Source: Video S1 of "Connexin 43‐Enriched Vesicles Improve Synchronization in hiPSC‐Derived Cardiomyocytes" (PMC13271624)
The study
The authors collect micrometre-sized vesicles from the plasma membrane of donor cells rich in the gap junction protein connexin-43. They call these vesicles Connectosomes, add them to cardiomyocytes grown from human induced pluripotent stem cells (hiPSCs), and study calcium signals and beating.

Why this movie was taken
It is the treated example; a companion movie shows untreated cells. The cells are day 20 hiPSC-derived cardiomyocytes in a 2D culture, expressing the calcium sensor GCaMP6f (green, brighter when calcium rises). They received Connectosomes from hiPSCs, about 10 per cell. Four rows are labelled Day 0 (before the vesicles were added), Day 2, Day 5 and Day 8 after treatment. Left column: brightfield; right column: green fluorescence of the same area. According to the methods, the same fields were found again each day using landmarks and recorded for 1 min at 60 frames per second, without external pacing. The playback speed of this file is not stated, and no clock or scale bar is visible.

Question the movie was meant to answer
How is the timing of calcium signals and beating arranged across the field, and does it differ between days?

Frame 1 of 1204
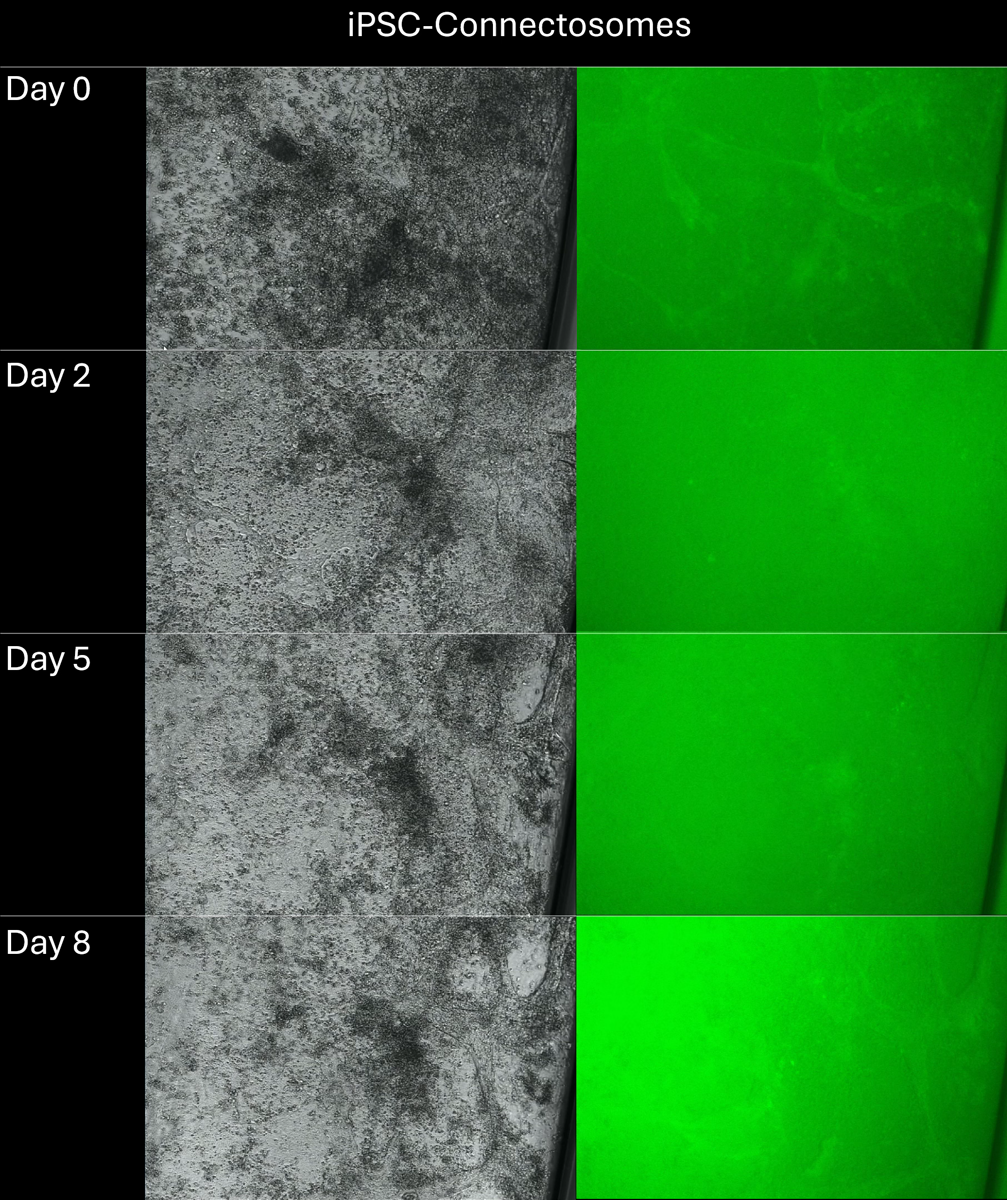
These hiPSC-derived cardiomyocytes form a sheet that paces itself: some cells depolarise spontaneously, and current passes through gap junctions, largely connexin-43 in working heart muscle, to bring neighbours to threshold. Each action potential opens L-type calcium channels, the entering calcium triggers further release from the sarcoplasmic reticulum, and the rise both drives contraction and brightens GCaMP6f. Day 20 cells are immature, and weak or patchy coupling would let separate clusters follow their own pacemakers. The experiment asks whether connexin-rich Connectosomes change that arrangement, presumably by adding channels or hemichannels to recipient membranes, so the timing between regions is what to follow.

The culture is uneven, with dense, multilayered clumps among thinner areas, so conduction paths are probably uneven too. By Days 5 and 8 the layer near the well edge contains rounded clearings, suggesting that the tissue has remodelled or pulled back there. On Day 0 a branching network of strands stands out in GCaMP6f, whereas Days 2 and 5 are nearly uniform and Day 8 is brightest, especially away from the edge. A single frame cannot separate resting brightness, medium background or illumination from a calcium transient, so neither beating nor synchrony can yet be judged on any day.

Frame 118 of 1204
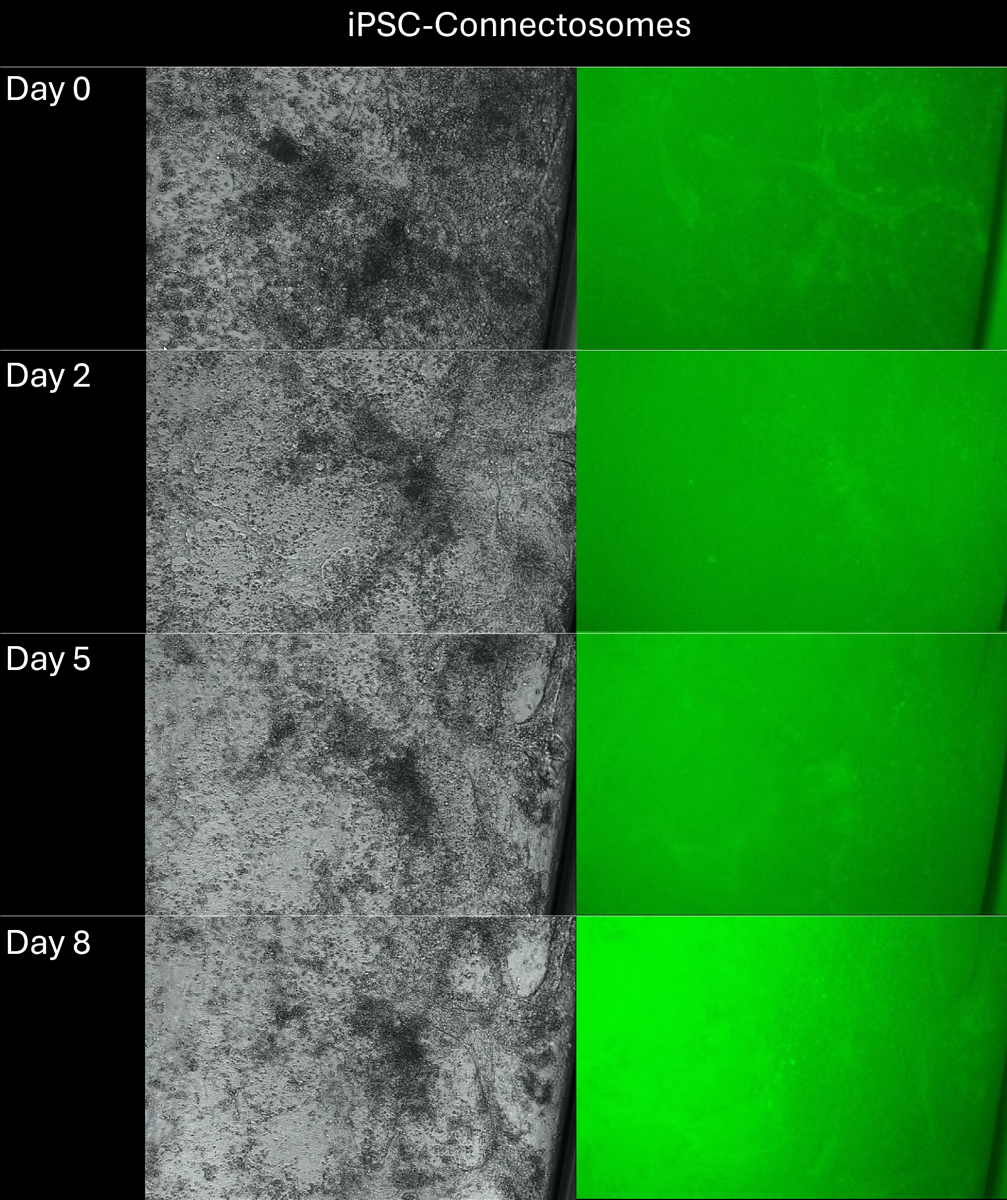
The cardiomyocytes fire spontaneously, and on Day 0 two regions already keep different rates. The branching GCaMP6f network is bright at the start, fades as calcium is presumably pumped back into the sarcoplasmic reticulum and extruded, and fires once more near frame 88. An arc-shaped strand farther from the well edge fires twice, near frames 31 and 76. Only its second impulse is followed by the network, so either one impulse in two fails to cross to the network or the arc has its own pacemaker.

On Day 5 a hidden network flares near frame 10 and is back at rest by about frame 60. Its inner arc dims before the strands near the edge. Day 8 strands also fade, and by the current frame inner strands at Days 5 and 8 are rising again. Day 2 shows no calcium transient.

Contraction shows in brightfield as small repeated displacements on every day. The Day 2 layer twitches early although its calcium pane is silent, so the two panes are not simultaneous recordings and calcium-to-contraction delay cannot be read.

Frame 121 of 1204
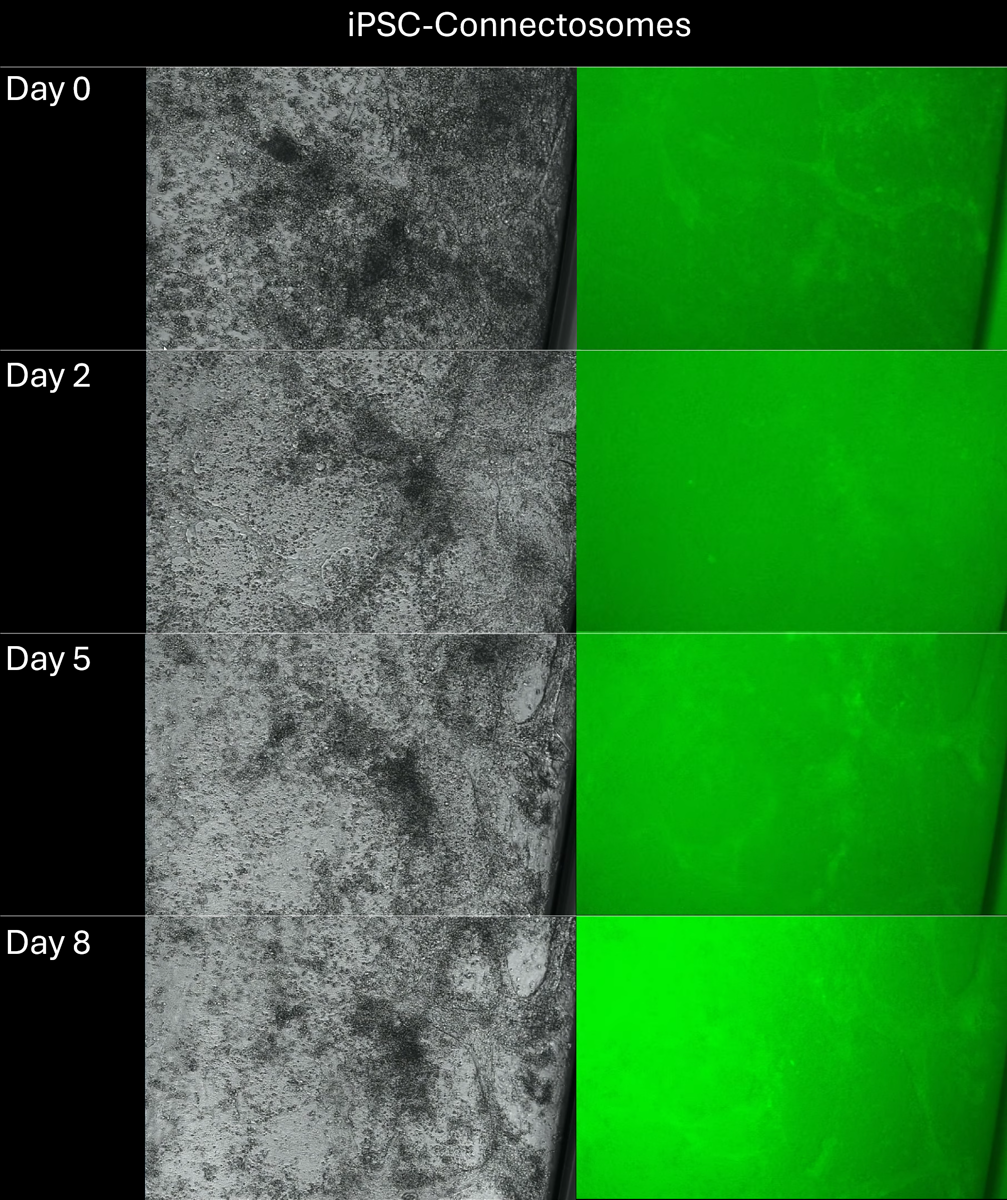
The Day 5 and Day 8 cells are in the upstroke of a new beat that starts in their inner strands. At the previous frame the inner arc at both ages has already climbed to roughly two thirds of its peak, while the network near the well edge is still close to rest. By the current frame the edge network has jumped too, to about 60% of its peak at Day 5 and nearly full height at Day 8.

Such a fast rise fits an action potential opening L-type channels and triggering sarcoplasmic release. The inside-to-edge order suggests one impulse that starts, or enters the field, in the inner strands and crosses to the edge through gap junctions. The calcium image refreshes only about every six frames, so the lag is about one refresh and its length is poorly known; a faster local calcium rise in the arc could add to it.

The Day 0 network stays lit while its inner arc rests, and Day 2 is silent. In brightfield the Day 5 layer is relaxing from a contraction. Synchrony cannot yet be compared between days.

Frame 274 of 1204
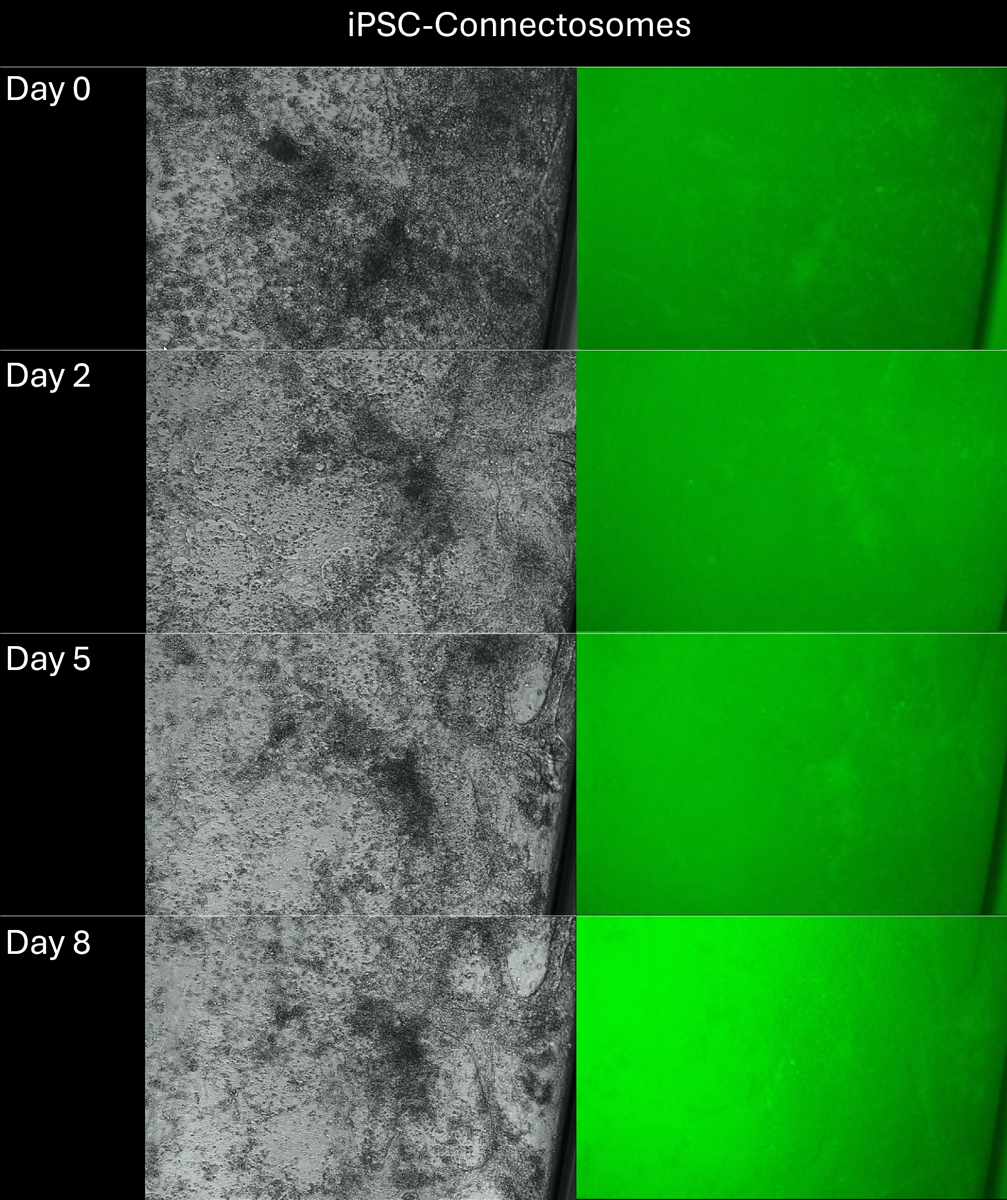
The Day 2 cardiomyocytes now fire a calcium transient, so their earlier silence was a rest between beats. The inner arc and patches farther in rise first, near frame 232, and the strands beside the dense clump and near the well edge follow within about one image refresh. All regions join this beat once and are near rest by the current frame, which fits one impulse crossing the whole field through gap junctions.

Day 0 is arranged differently. The inner arc fires near frames 130, 181 and 229, but the network toward the edge fires only near 187. It follows the middle impulse by about six frames and is still decaying while the arc fires alone before and after it. A lone bright spot beside the dense clump falls after a long plateau that ignores both rhythms; it is probably a cell not coupled to them.

Day 5 and Day 8 strands each complete the beat in progress and fire once more, with the arc and edge network matched one to one. The Day 5 arc again rises and fades first. Layers at Days 0, 5 and 8 contract in brightfield, and the Day 0 inner region can shorten while the edge region is still.

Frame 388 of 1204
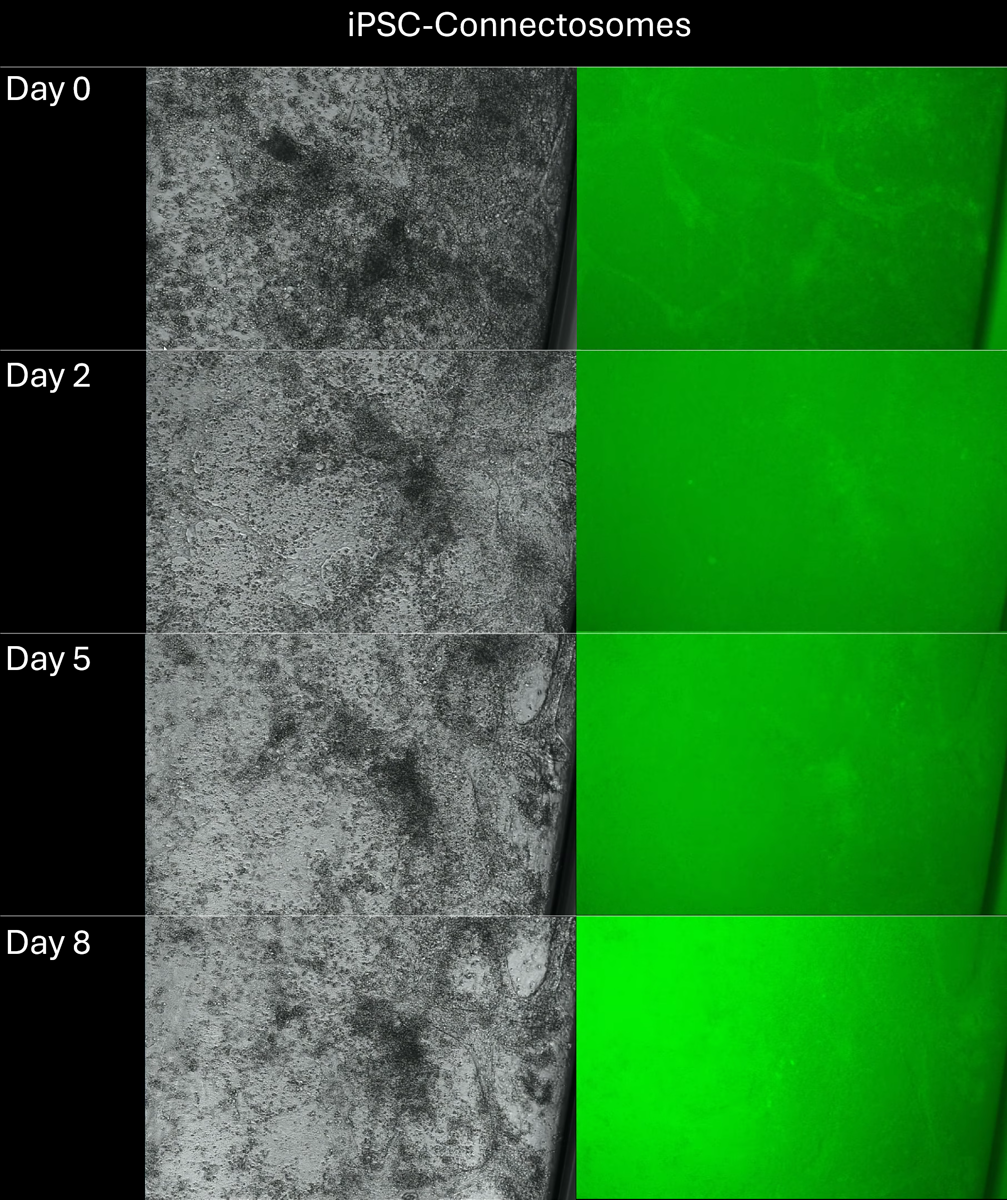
The Day 0 tissue repeats its two-rate pattern. The inner arc fires near frames 277, 325 and 373, and the network toward the well edge fires near 283 and 382, each time about six to nine frames after every second arc impulse. Two independent pacemakers would tend to drift apart, so this fixed lag favours a weak connection that passes every other impulse. In other hiPSC cardiomyocyte sheets, a narrow path opening into wider tissue gave such 2:1 block under fast pacing (PMC6610482). The widely separated branches of the network itself fire together.

At Day 5 the cells rest, fire once and are near rest again by the current frame. The inner arc rises about nine frames before the edge network and fades before it, which fits a travelling impulse better than slow local calcium removal alone. Day 8 cells also fire once, inner strands slightly first.

Day 2 shows no calcium transient and so rests longer between beats, although comparing rates assumes equal playback speed across rows. Its brightfield, recorded at another moment, starts its second twitch near frame 361, about 345 frames after the first, which supports slow pacing.

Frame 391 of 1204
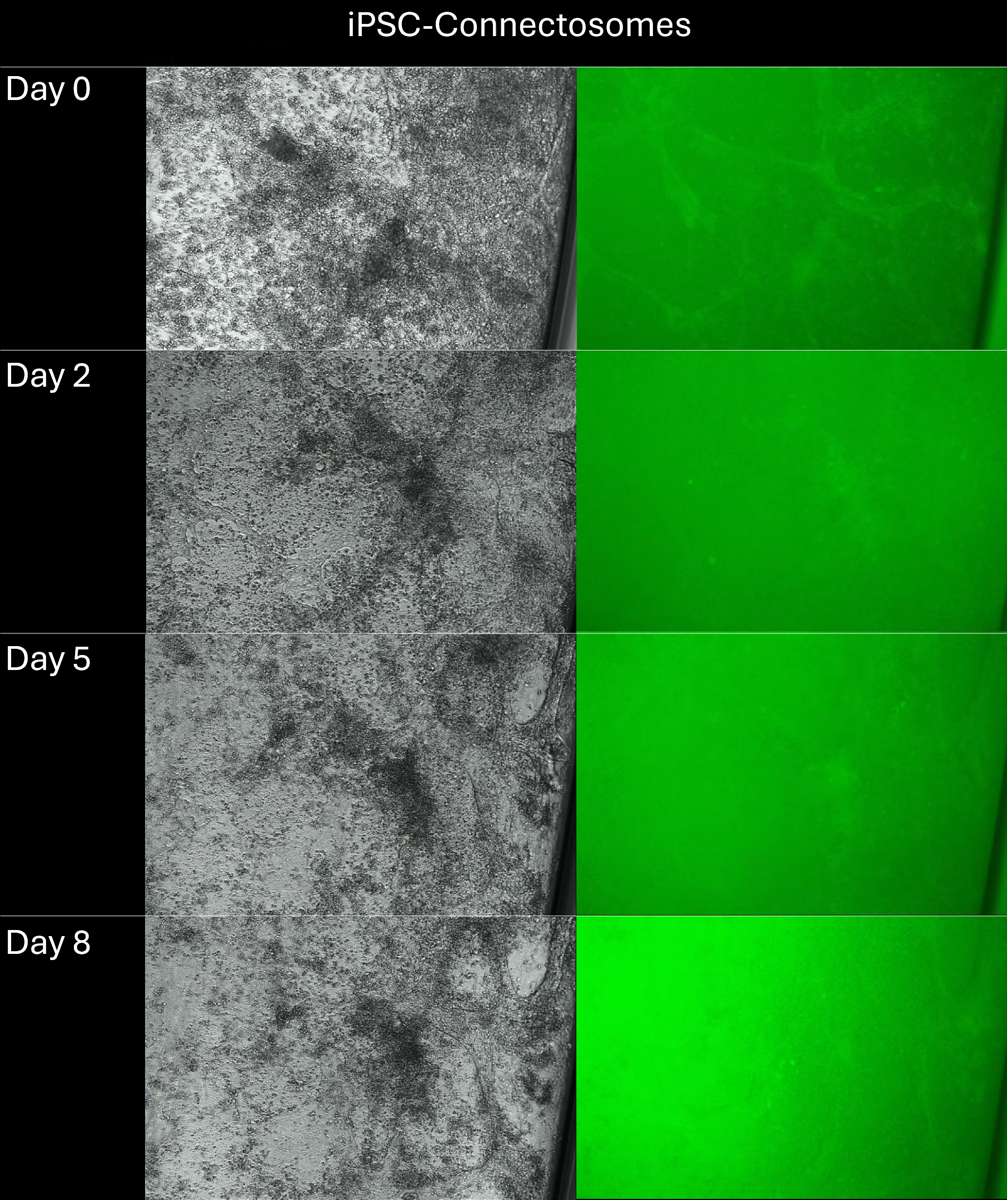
The cardiomyocytes show no new calcium beat in these few frames. The Day 0 network and inner arc are both near the peak of the transient they share, the one arc impulse in two that reaches the network. Day 2 tissue remains quiet, Day 5 tissue stays near rest, and Day 8 keeps faint traces. Calcium removal usually takes far longer than the upstroke, and the calcium image refreshes only about every six frames, so little change is expected.

In brightfield the Day 5 layer begins a contraction while its calcium pane is near rest, in keeping with the two panes having been recorded at different moments.

The Day 0 cell layer abruptly looks brighter in brightfield, but its dense clumps and strands keep their shape and position, and the whole field brightens, including near the well wall. That is an illumination or exposure change rather than contraction. The interval adds nothing on whether treatment alters synchrony.

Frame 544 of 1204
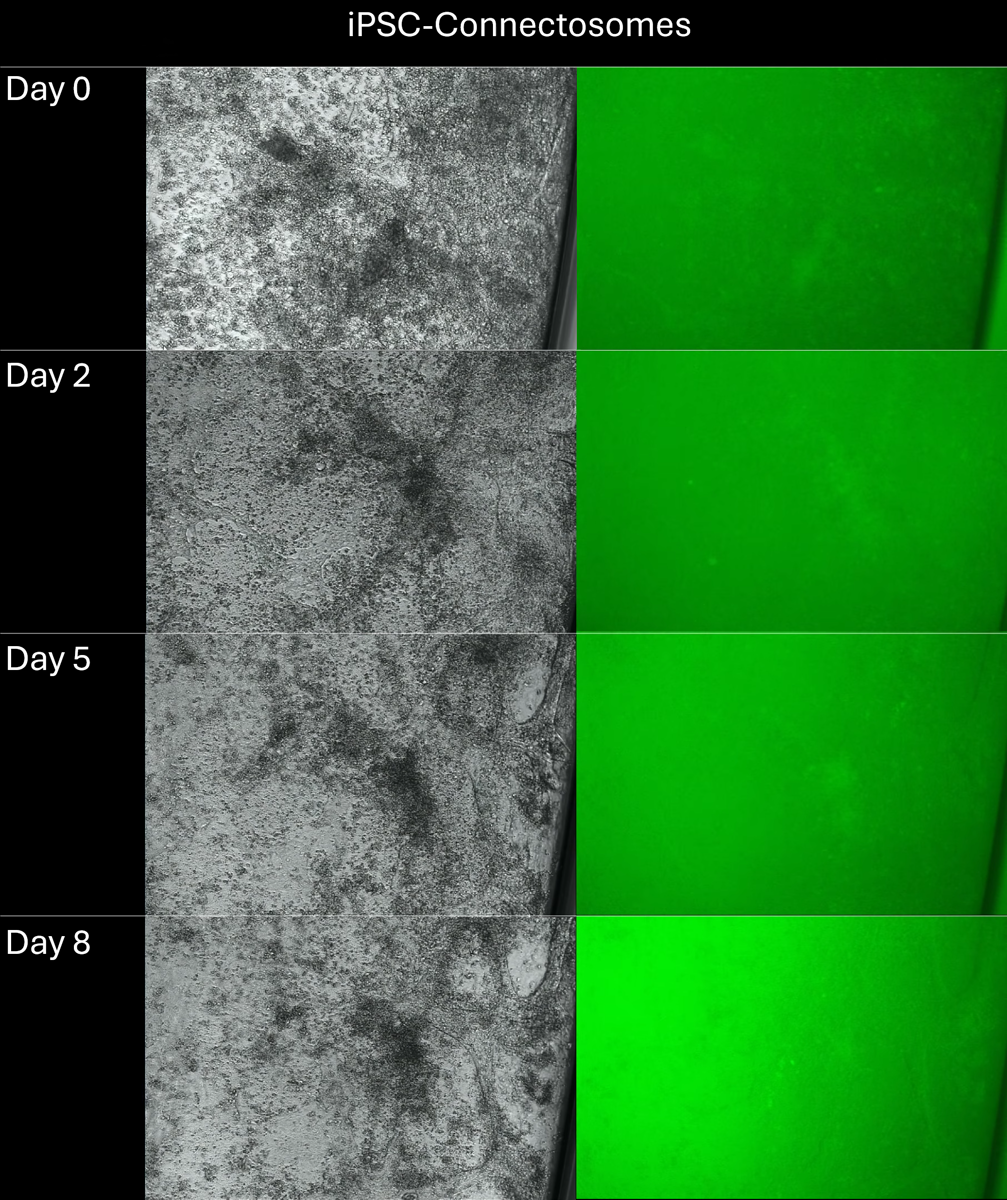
The Day 0 tissue keeps its 2:1 arrangement. The network finishes one calcium transient, rests and fires near frame 481, returning near rest by the current frame. The inner arc fires near 427, 475 and 523, and its middle impulse leads the network by about six frames. The arc's shared transients last longer than the ones it fires alone. Alternation of this kind fits neighbouring resting cells shortening the blocked beats by drawing current from the arc, though the movie does not report voltage.

Day 5 cells fire once, near frame 445 in the inner arc and 451 in the edge network, then clear. The arc and network overlap for most of the transient, so any conduction delay is short. Transients in the Day 0 network last about 45 frames at half height and about 38 at Day 5, so calcium may be cleared somewhat faster at Day 5 if rows play at equal speed; maturation could explain that as well as treatment.

Day 8 strands fire once. Day 2 shows no calcium transient. Contraction repeats in brightfield at Days 0, 5 and 8, at nearly the same intervals as the calcium beats.

